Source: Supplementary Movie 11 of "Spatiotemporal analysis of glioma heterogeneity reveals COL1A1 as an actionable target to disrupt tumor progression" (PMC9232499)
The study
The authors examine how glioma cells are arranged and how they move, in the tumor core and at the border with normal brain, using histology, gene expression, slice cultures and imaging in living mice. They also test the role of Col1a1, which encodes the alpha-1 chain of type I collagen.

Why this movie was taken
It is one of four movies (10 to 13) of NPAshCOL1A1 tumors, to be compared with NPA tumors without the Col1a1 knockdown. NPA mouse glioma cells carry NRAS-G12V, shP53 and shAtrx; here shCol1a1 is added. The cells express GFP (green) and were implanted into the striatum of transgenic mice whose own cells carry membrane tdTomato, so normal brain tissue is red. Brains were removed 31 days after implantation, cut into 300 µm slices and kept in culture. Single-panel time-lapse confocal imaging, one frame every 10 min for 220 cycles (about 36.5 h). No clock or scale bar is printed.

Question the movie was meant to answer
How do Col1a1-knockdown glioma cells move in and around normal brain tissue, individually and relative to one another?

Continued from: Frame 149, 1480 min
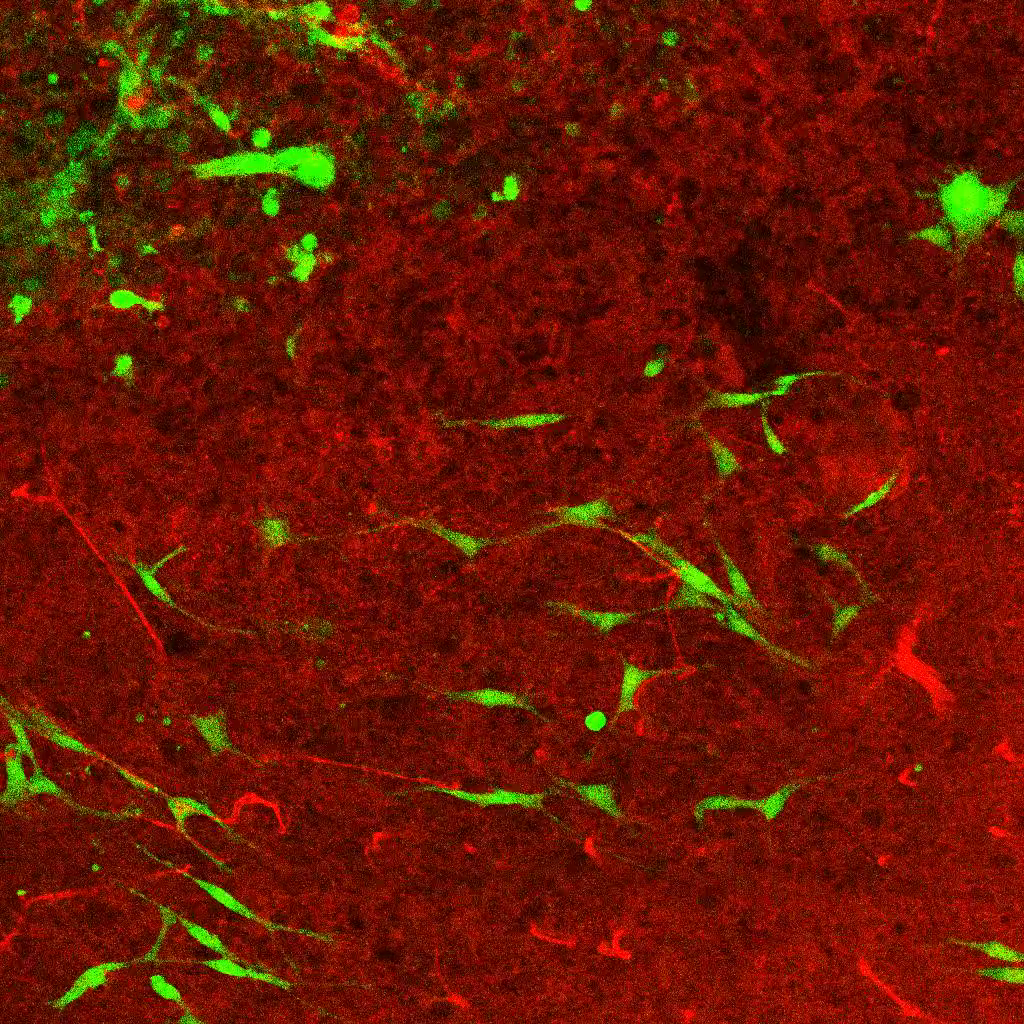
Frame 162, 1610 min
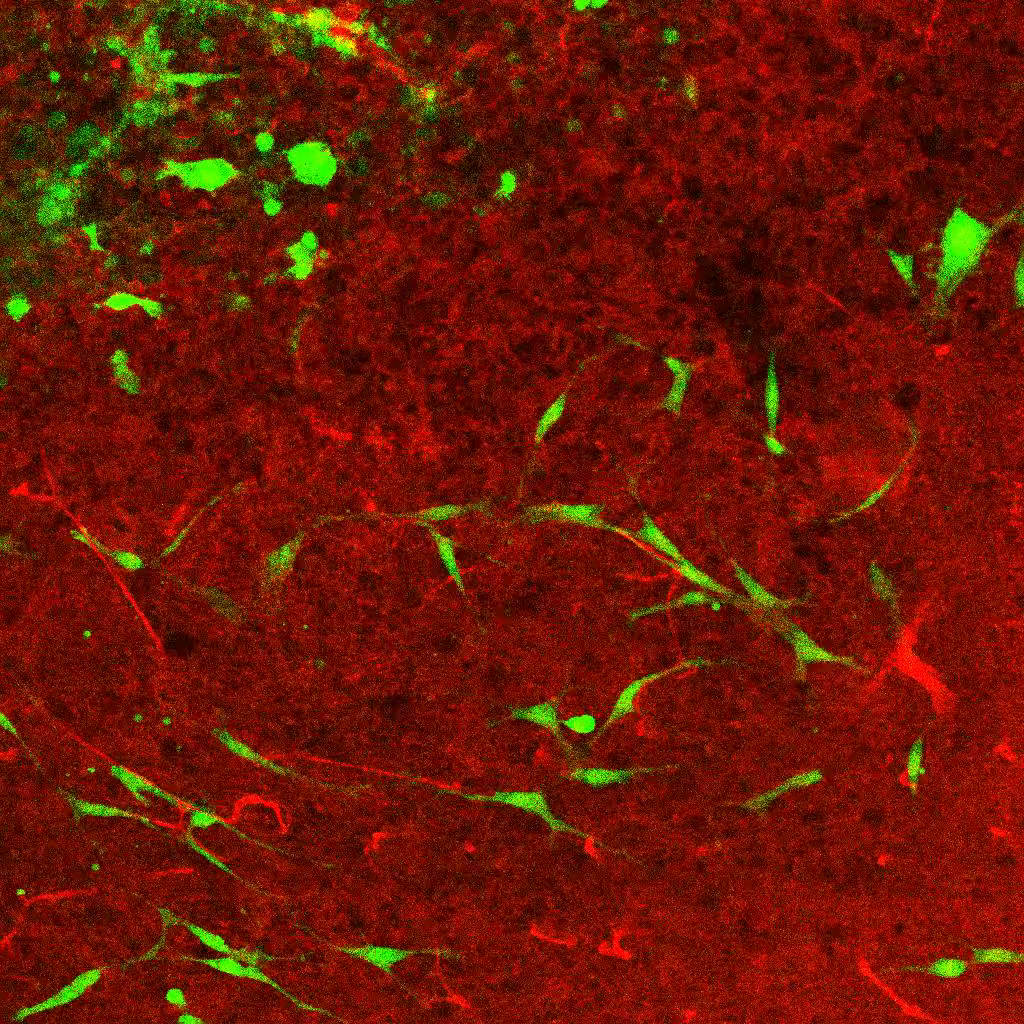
Glioma cells here turn mostly by collapsing one polarity axis and building another. Below the weak-tdTomato patch, a horizontal spindle draws in to a compact, branched body by 1540 min, then lengthens at nearly right angles by 1610 min, its process reaching the patch margin. A spindle deeper in the neuropil shortens at 1500 min, then re-extends obliquely. Nearby, two cells converge until they look like one C-shaped body, probably overlap rather than fusion. The cell on the axon bundle's rim holds its soma and sends a long process back around the edge, the way it came, further supporting edge guidance.

The long file now reaches toward the bright vessel as its front cell advances, its middle bodies lying along a thin tdTomato profile. A cell just beside it migrates the opposite way. That cell is not on the track, but it shows that neighbours a body length apart need not share a heading.

The large corner cell stretches into two lobes and separates abruptly between 1590 and 1610 min. Delayed cytokinesis or traction-driven fission is possible, but so are two overlapping cells all along, which would complicate my single-cell account. The round cell beside the central vessel, still unsplit, only deforms as a spindle reaches it.

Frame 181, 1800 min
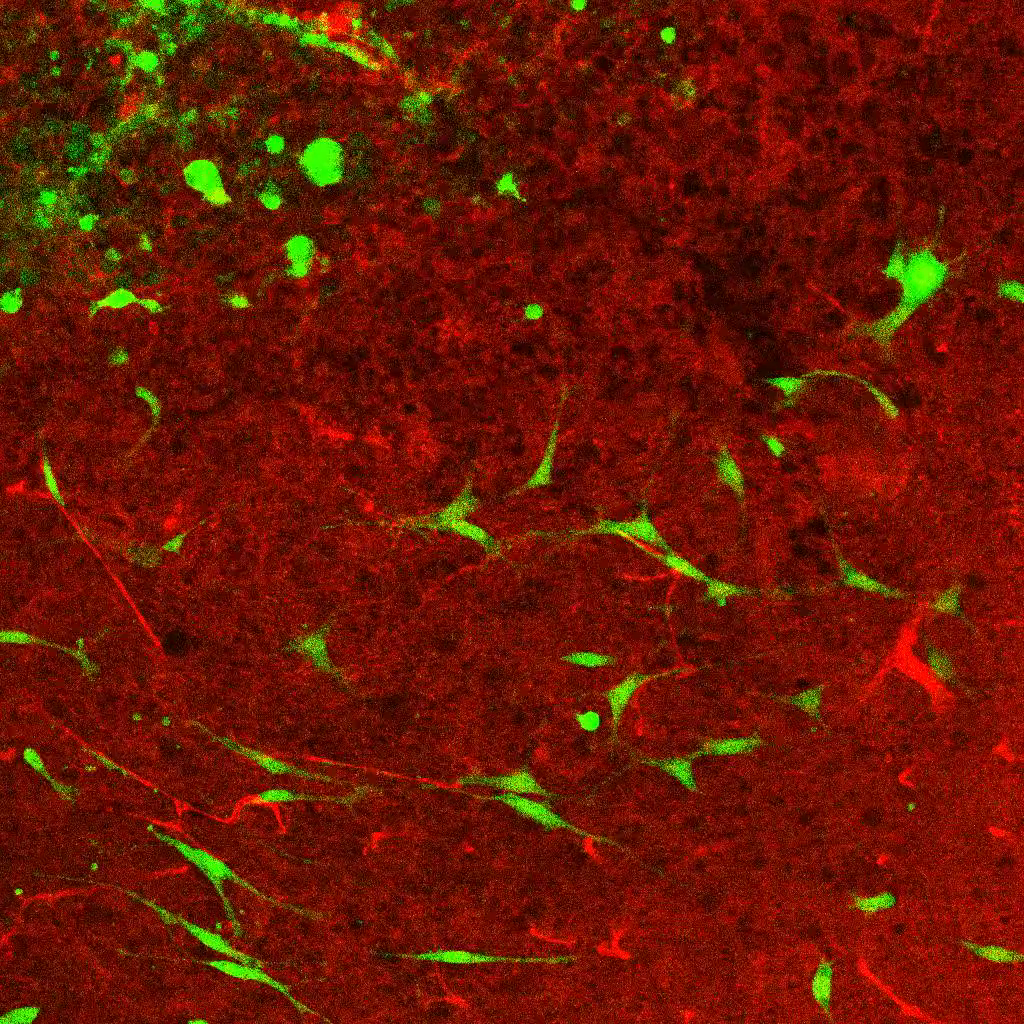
The glioma cells are using host edges as tracks while still choosing their own headings. The axon-bundle rim cell holds its soma still until about 1750 min while a long process arcs back around the edge; by 1800 min the soma has slid rapidly along that arc. It retraces the rim it had followed earlier in the other direction, so the edge sets the path but not the heading. This is guided saltatory migration, probably with active nuclear translocation. Another cell crosses beneath the weak-tdTomato patch and meets it from the opposite direction.

That second cell came from the C-shaped body, whose partner leaves the other way by 1700 min and then rounds, supporting overlap rather than fusion. Below the patch, a spindle slides past a compact cell and turns, leaving it behind.

The long file breaks up. Its front cell reaches the bright vessel by about 1690 min, where it meets another cell that had come down onto the wall; they overlap on the vessel, then leave it in different directions by 1800. Rear cells bunch, and middle cells stay along a thin probable capillary. Elsewhere a cell climbs along another, so vessels can carry cells as well as anchor them.

The smaller body that separated from the large corner cell rounds and shrinks, suggesting decline. The small round cell beside the central vessel remains unsplit.

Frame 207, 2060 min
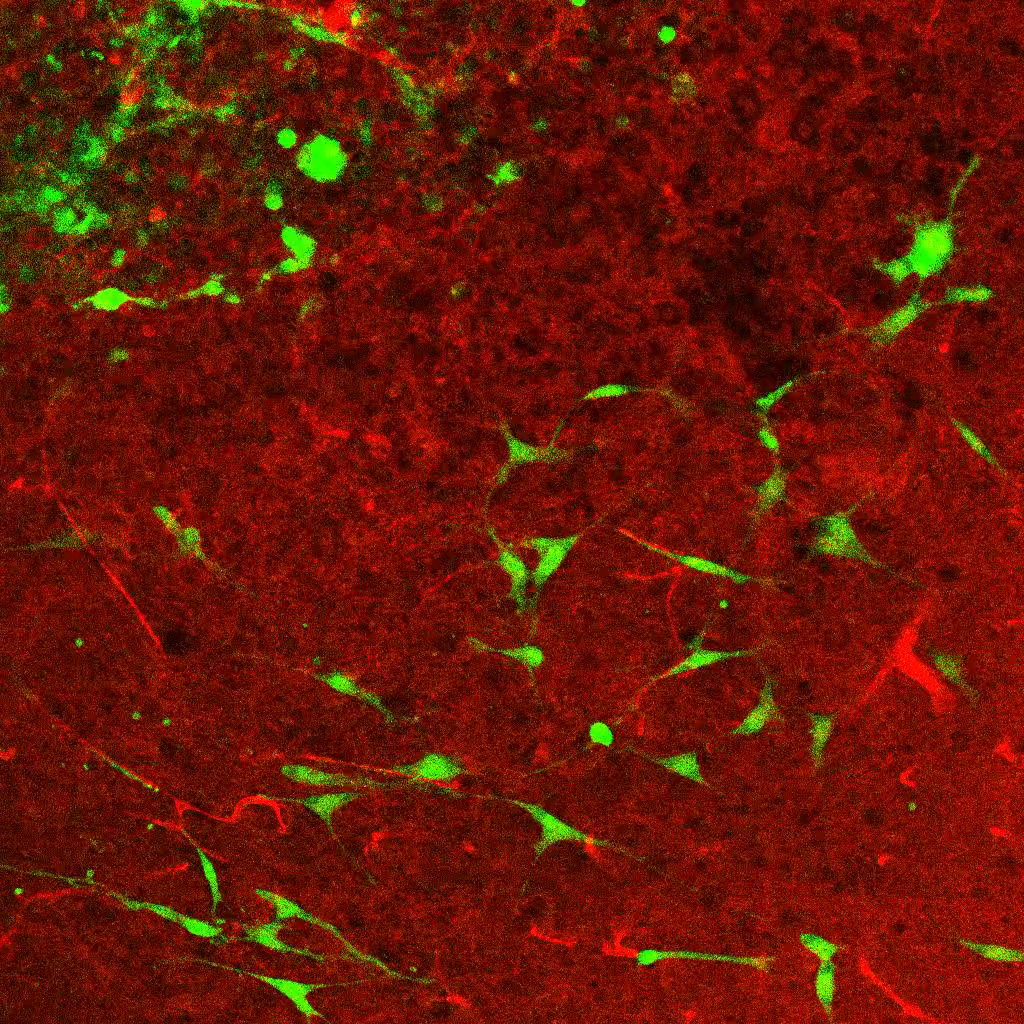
The glioma cells repeatedly extend a process first and move the soma later, then often reverse or stall at contacts. Left of the weak-tdTomato patch, a spindle holds its soma back while its tip bends sharply by 1970 min; its body then rounds that bend by 2060 min, confirming that the process sets the route. A second cell follows close behind. Near the lower vessels another spindle's process reaches a vessel by about 1890 min, and its soma is drawn up to it by 1950.

The rim cell finishes its slide and overlaps the cell coming the other way, so that by about 1890 min they look like one body against the compact neighbour. The GFP signal there then falls by nearly half between about 1920 and 1970 min, so one of the two probably left in depth. The cell that remains re-extends a process along the axon-bundle edge. A third cell reverses its polarity and comes up to join them, so the rim gathers cells without giving them one heading. Another migrant, deep in brain, loops back to touch a stationary neighbour.

Beyond the patch, the large bright cell's thick lower lobe becomes a separate spindle, from overlap or late separation. Several resting cells at the dense corner now link by processes. Two round cells are probably dying: the body that split from the large corner cell, shrinking for hours, vanishes between 1990 and 2000 min, and a lone round cell collapses to a small remnant at 2040. The central round cell remains unsplit.

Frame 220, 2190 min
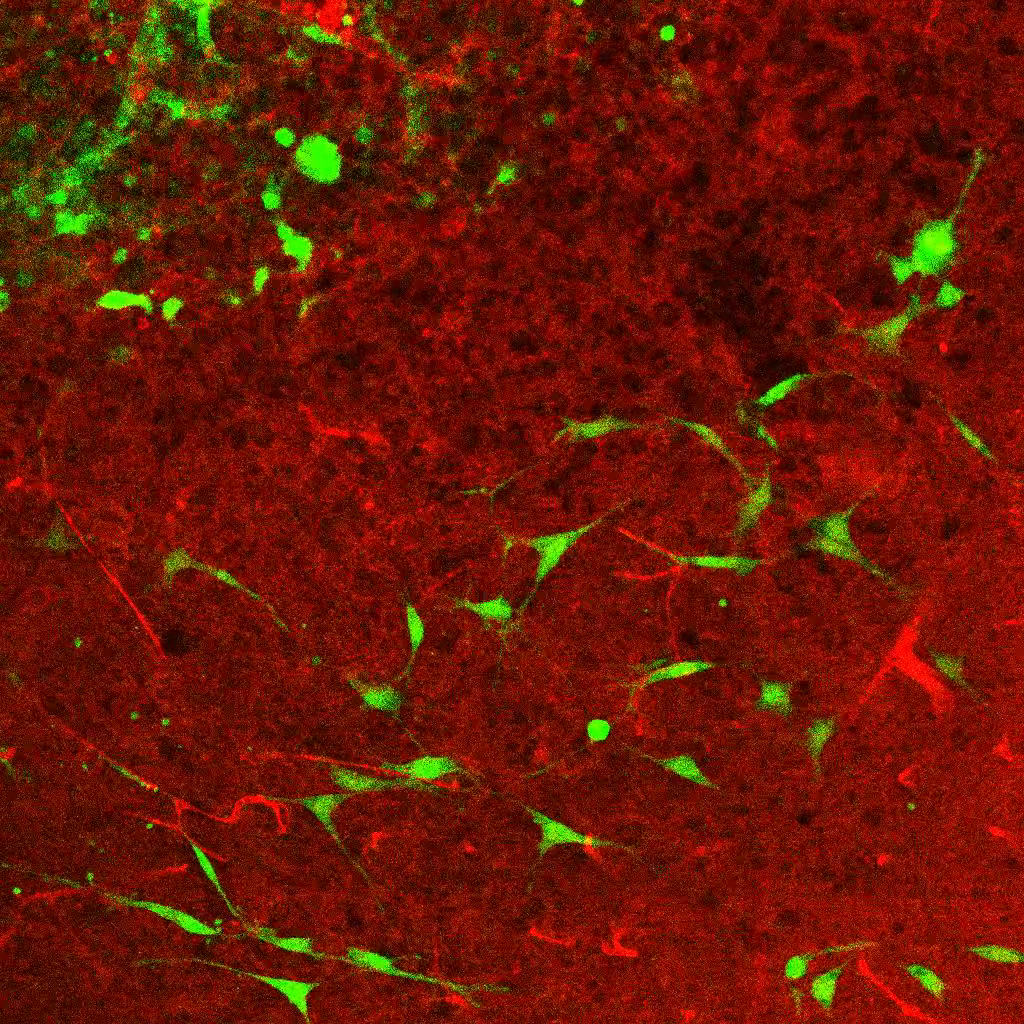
The glioma cells end the movie by following one another over short stretches, still without a shared stream, and more slowly than they began: over an hour a cell's outline now mostly overlaps its old position, which it did not in the first hours. Slice decline, light damage or crowding could all slow them.

The spindle that rounded the bend keeps its soma nearly still while its process curves ahead until about 2120 min; the soma then slides along that arc toward the axon-bundle rim cells. Its follower draws in its branches and takes the same route, leaving a thin branched remnant behind. A common tissue track or contact with the leader could explain this.

Saltation is clearest near the lower vessels: a small soma sits behind a long straight process until 2100 min, covers about five of its own diameters by 2120, then rounds up. Ahead of it, the migrant and its stationary neighbour, joined since 2060, stretch a bridge between them and part by 2130. They were separate before they touched, so this is contact and release, not division. In the lower file, a clustered cell slips forward along the shared path.

Elsewhere, two neighbours separate, one with fine, splayed processes, while another cell turns nearly at right angles. Links between dense-corner cells partly retract, so those contacts were transient. The central round cell never visibly divides.

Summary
GFP-labelled NPAshCOL1A1 glioma cells spend the movie invading host brain mainly as separate, repeatedly repolarising crawlers. A cell extends a long process, holds its soma back, then slides the soma along that route, as at 80–100, 1750–1800 and 2100–2150 min; actomyosin contraction probably helps drive the slide. The cells also turn by withdrawing one process and building another (1540–1610 min). At least six cells probably divide (splits near 210, 250, 380, 1000, 1260 and 1320 min): each rounds for 50 to 100 min, becomes a pair, and crawling cells follow. Contacts form and loosen, from the chain and cluster at 500–680 min to the long file at about 1280–1610 min, which later breaks up. Host structures shape paths: thin probable capillaries hold, carry or turn some cells, and the rim of a probable axon bundle bends others from about 1080 min. In the dense tumor corner many rounded cells stay put, one becomes an invading spindle at 820–960 min, and another, shrinking for hours, vanishes near 2000 min, probably by death. The number of cells in view out in the brain stays similar, but they slow clearly in the second half. Most are still elongated or branched at 2190 min.

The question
The movie answers the question partly. It shows clearly that these knockdown cells move individually, intermittently and on differing headings, with frequent turns. Neighbouring cells' hourly moves are almost uncorrelated in direction (mean cosine about 0.04). Nearby elongated cells are only modestly more parallel than distant ones, so local alignment does not mean a common direction. They touch, file along shared paths and separate; at 1610 min a cell just beside the file moves the opposite way. Short leader–follower episodes occur at 2060–2190 min, but I saw no lasting stream. In other work, COL1A1 loss removes streams of aligned glioma cells (PMC11095212), which this behaviour fits. It cannot show the cause: collagen is unlabelled, and no NPA cells are in this field. The NPA border movies I looked at show a dense, partly aligned front that this field lacks, but also lone cells in brain, so solitary invasion by itself is not specific to the knockdown. Depth overlap and the missing scale bar limit tracking and speeds.

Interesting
First, cells curve around the rounded tdTomato domain, and one slides along its rim in one direction (1360–1480 min) and later back (1750–1800 min). The edge therefore guides the path without fixing the heading, by contact or stiffness. Human glioma stem cells wind around striatal axon bundles (PMC6503361). I am fairly confident of the guidance, less so that it is an axon bundle; myelin staining and tracking around many such domains would test both.

Second, small GFP spheres appear in the neuropil and some stay nearly fixed, including a pair visible from 680 to 2190 min. They could be apoptotic bodies, fragments torn from processes, or migrasome-like deposits. I am confident they persist but unsure of their origin; faster 3D imaging with a membrane label and caspase reporter, then electron microscopy, would help.

Third, one small compact cell can be followed from 0 to 2190 min without splitting. It drifts, doubles back, grows short processes (about 420–720 min), stands still (about 750–910 min), moves again and settles beside the central vessel. Early on its rounded profile is only about half the area of dividing cells. I am confident it is not slow mitosis; whether it is a quiescent tumor cell moving in a compact mode or another GFP-bearing cell is a guess. A FUCCI reporter, a histone label and microglial staining would separate these.

